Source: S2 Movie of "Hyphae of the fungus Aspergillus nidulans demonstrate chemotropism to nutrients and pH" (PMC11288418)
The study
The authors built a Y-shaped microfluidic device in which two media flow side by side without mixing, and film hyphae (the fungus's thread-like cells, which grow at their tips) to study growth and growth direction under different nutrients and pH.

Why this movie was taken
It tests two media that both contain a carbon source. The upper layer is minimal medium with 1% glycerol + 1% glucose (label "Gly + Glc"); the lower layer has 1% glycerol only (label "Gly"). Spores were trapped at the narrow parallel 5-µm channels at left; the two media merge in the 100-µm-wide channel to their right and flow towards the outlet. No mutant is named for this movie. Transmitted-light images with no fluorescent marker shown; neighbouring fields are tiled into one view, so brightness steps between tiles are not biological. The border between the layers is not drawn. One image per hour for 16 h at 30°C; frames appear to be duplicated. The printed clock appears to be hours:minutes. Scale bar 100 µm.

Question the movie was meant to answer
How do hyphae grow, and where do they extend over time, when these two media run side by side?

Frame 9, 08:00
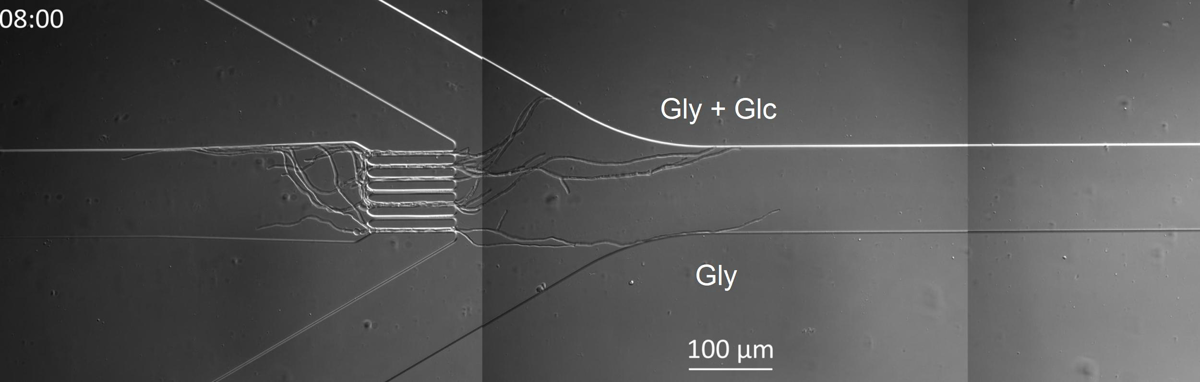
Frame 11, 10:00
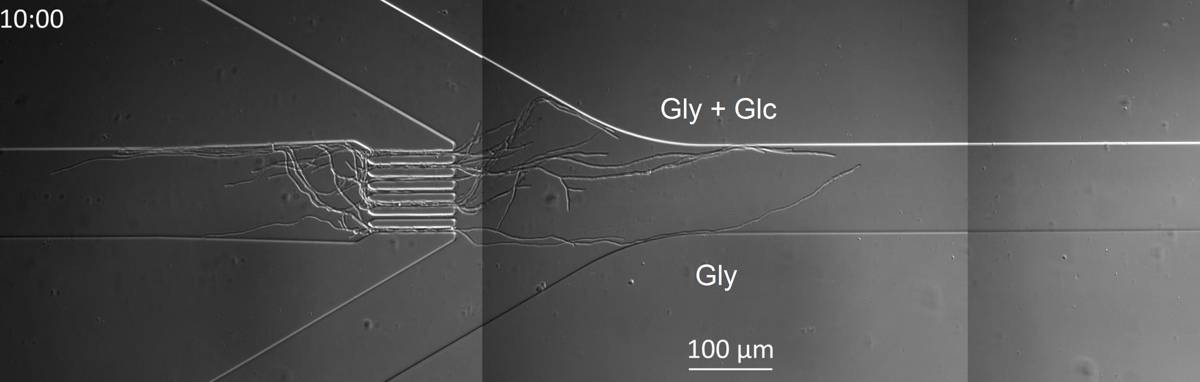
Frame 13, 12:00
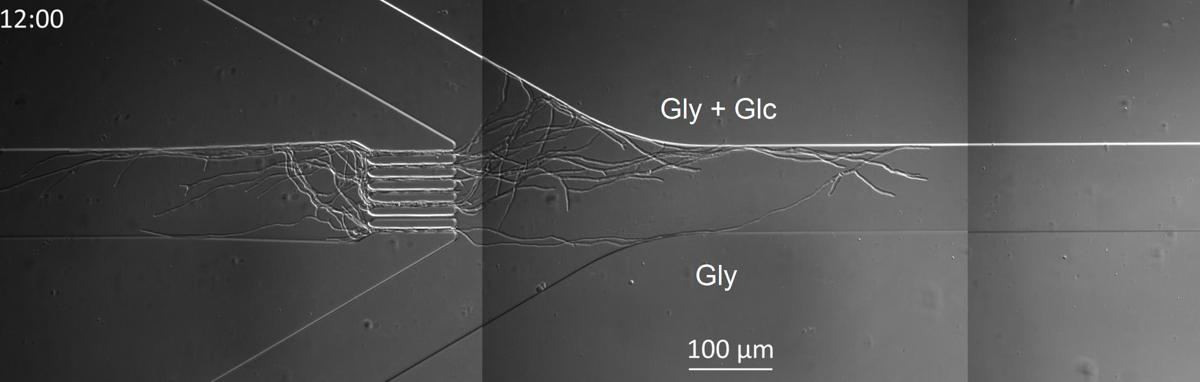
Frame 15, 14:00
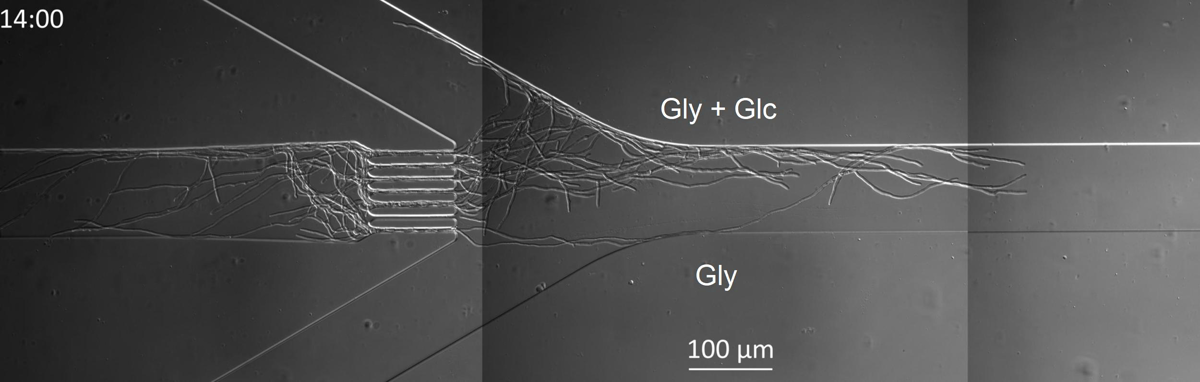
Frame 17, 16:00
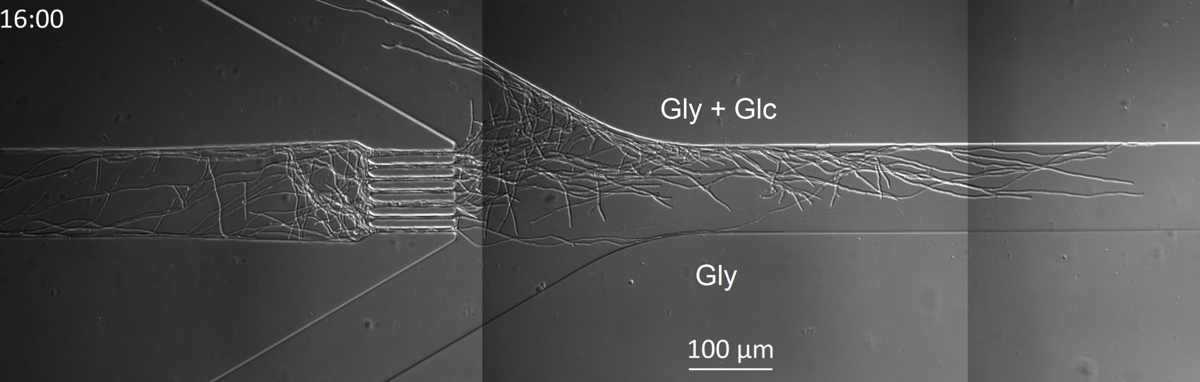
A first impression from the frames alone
One hypha stays almost unbranched in glycerol but forks and branches soon after entering the glucose side. Seen: over 400 µm of trunk on the glycerol side bears one branch through 16:00. The distal part produces two branches about 25 µm apart by 12:00, soon after the tip passes the midline. The same cell line samples both media, so this is close to an internal control. In filamentous fungi branching is usually tied to excess vesicle supply. Inference: local carbon may set branch-site formation even when cytoplasm is shared. Tip age, hyphal length and damage are competing causes, and n is 1.

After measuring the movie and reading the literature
Hypha branches near its tip after reaching glucose
One mould thread grew about 450 micrometres along a glycerol stream with one clear side branch and then made two branches close behind its tip within about two hours of crossing into glucose, but another thread in the same movie crossed without doing so and a thread crossing between two pH media also branched, so glucose is not shown to be the trigger.

The tests that would settle the interpretation could not be run: no movie has glucose on both sides without another difference, a crossing from glucose into glycerol, or an osmotic match. The nearest control came out against glucose specificity, and one hypha in the same movie is a counterexample.

The observation itself is real, in one hypha. It lays down about 450 um of wall on the glycerol side with one clear lateral, which appears 5-6 h after that wall formed and 287 um behind the tip. The tip reaches the midline at 09:00. It is unbranched at 10:00, and at 11:00 has a 27 um branch and a bud 19 um apart, 52-71 um behind the tip; by 12:00 both are clear branches. A small stub and a neighbour at the trap exit leave the trunk count slightly uncertain.

Clock time alone does not explain it. A second hypha stays about 400 um in glycerol until 16:00 with no clear branch, though buds at the wall could be missed.

Across S1 and S2, 3 of 5 hyphae that entered the glucose side branched near the tip soon after. In S1 the lower leader balloons just past the midline, slows and forks, and a lateral also swells and forks. The other two did not: in S2 the hypha from the y~205 channel passes the midline at 02:00 and shows no side branch on its advancing part until about 07:00, and S1's central, border-running hypha thickens but branches later.

More evidence cuts against the first reader. The always-in-glucose leader measured in S2 has a lateral about 5 h late, 172 um behind the tip, so glucose as such does not give near-tip branching. In S5 the one clear crossing, pH 8 to 6.5, bears a branch 78 um behind the tip within about 2 h. Carbon-free trunks in S1 branch too. The S2 tip did not speed up on entry. Contact and damage remain possible.

My reading is that entering the richer medium helps branching in the new stretch (about 45%), with chance and a general medium-change response as main rivals. Seen: positions and times. Untested: cause, and whether carbon sets branch sites 'even when cytoplasm is shared'; no marker shows septa, cytoplasm or vesicles.

The source paper already reports three times more branching in S1's glucose layer, and Fig 1 and S1 Fig show the layer-wide bias. What is left is the timing along single hyphae. Searches found no paper measuring that, but older literature is poorly covered.

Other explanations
1. Ordinary chance, hyphal length or maturity: ~25%. For: n=1 chosen post hoc, 2 events; 2 of 5 entering hyphae did not do it; S5 hyphae also branch past the midline. Against: post-hoc P 0.006; glycerol neighbour without clear branch.
2. General response to any change of medium, or the osmotic step of +1% glucose (about 55 mM by arithmetic): ~20%. For: 1 of 1 clear S5 crossing branched near the tip; swelling and slowing in S1. Against: no swelling seen in S5; the non-branching S2 crossing.
3. Contact with the upper hypha crossing at x~868, or local damage: ~7%. For: it arrives in the same hour ~15 px from the x=855 site, and x=840 looks lumpy at frame 12; cutting the apical cell raises branching in A. niger. Against: main tip keeps growing at 41-46 um/h; the S1 leader swelled and forked with no neighbour touching.
4. Colony-wide burst at 10-12 h: ~3%. For: upper hyphae also branch then. Against: glycerol stretches stay bare in the same hours.

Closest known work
Nearest: PMC11288418 (opened, the source): same data, layer-wide rise in branching with glucose is reported. Left as new: only the along-one-hypha timing and position (2 branches, 52-71 um behind the tip, by 2 h after crossing) and the mixed 3 of 5 count.
PMC5519613 (opened in part): A. niger second compartments branch at 30% in 4 h, 93% after the apical cell is cut, and apical cells sustain growth when carbon is limiting; a damage trigger, not a nutrient border.
PMC7481688 (opened in part): single-hypha microfluidics; growth pauses in T. helicus usually go with branching; no two-medium border.
PMC7138781, PMC6613077, PMC12069525, PMC7082364 (abstract openings only): self-sustaining apical compartments; obstacle contact; subapical support of tip growth; hyphae of one mycelium in different microenvironments. No carbon-border branching in those openings.
From memory, untested: classic shift-up and hyphal growth unit work (Katz, Trinci) ties richer medium to shorter branch spacing.

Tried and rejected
Frames 18-34 as extra evidence: rejected, same series with tracks.
Strand near x=845-880 in frame 14 as another branch: rejected, a neighbouring tip is seen arriving at x=845 in frame 13.
Strand at x=570-625 in frames 10-11 as a trunk branch: most likely the second hypha passing over, with steady speed 29-33 um/h.
The lateral from x=498 as a further S2 crossing: not counted, it enters a crowd at y~190 by frame 10 and its own branches cannot be assigned.
The S1 lateral from x=580: not counted, strands overlap at its side branch.
The second S5 hypha (x~365): not counted, it carries a small branch at the midline by frame 5 but its crossing time was not fixed.
S3: hyphae already branched along the lower wall, no clean crossing. S4: the hypha tops out about at the midline, unbranched at first. 
Not done: S6; a blind or automated branch count; a measured border position.

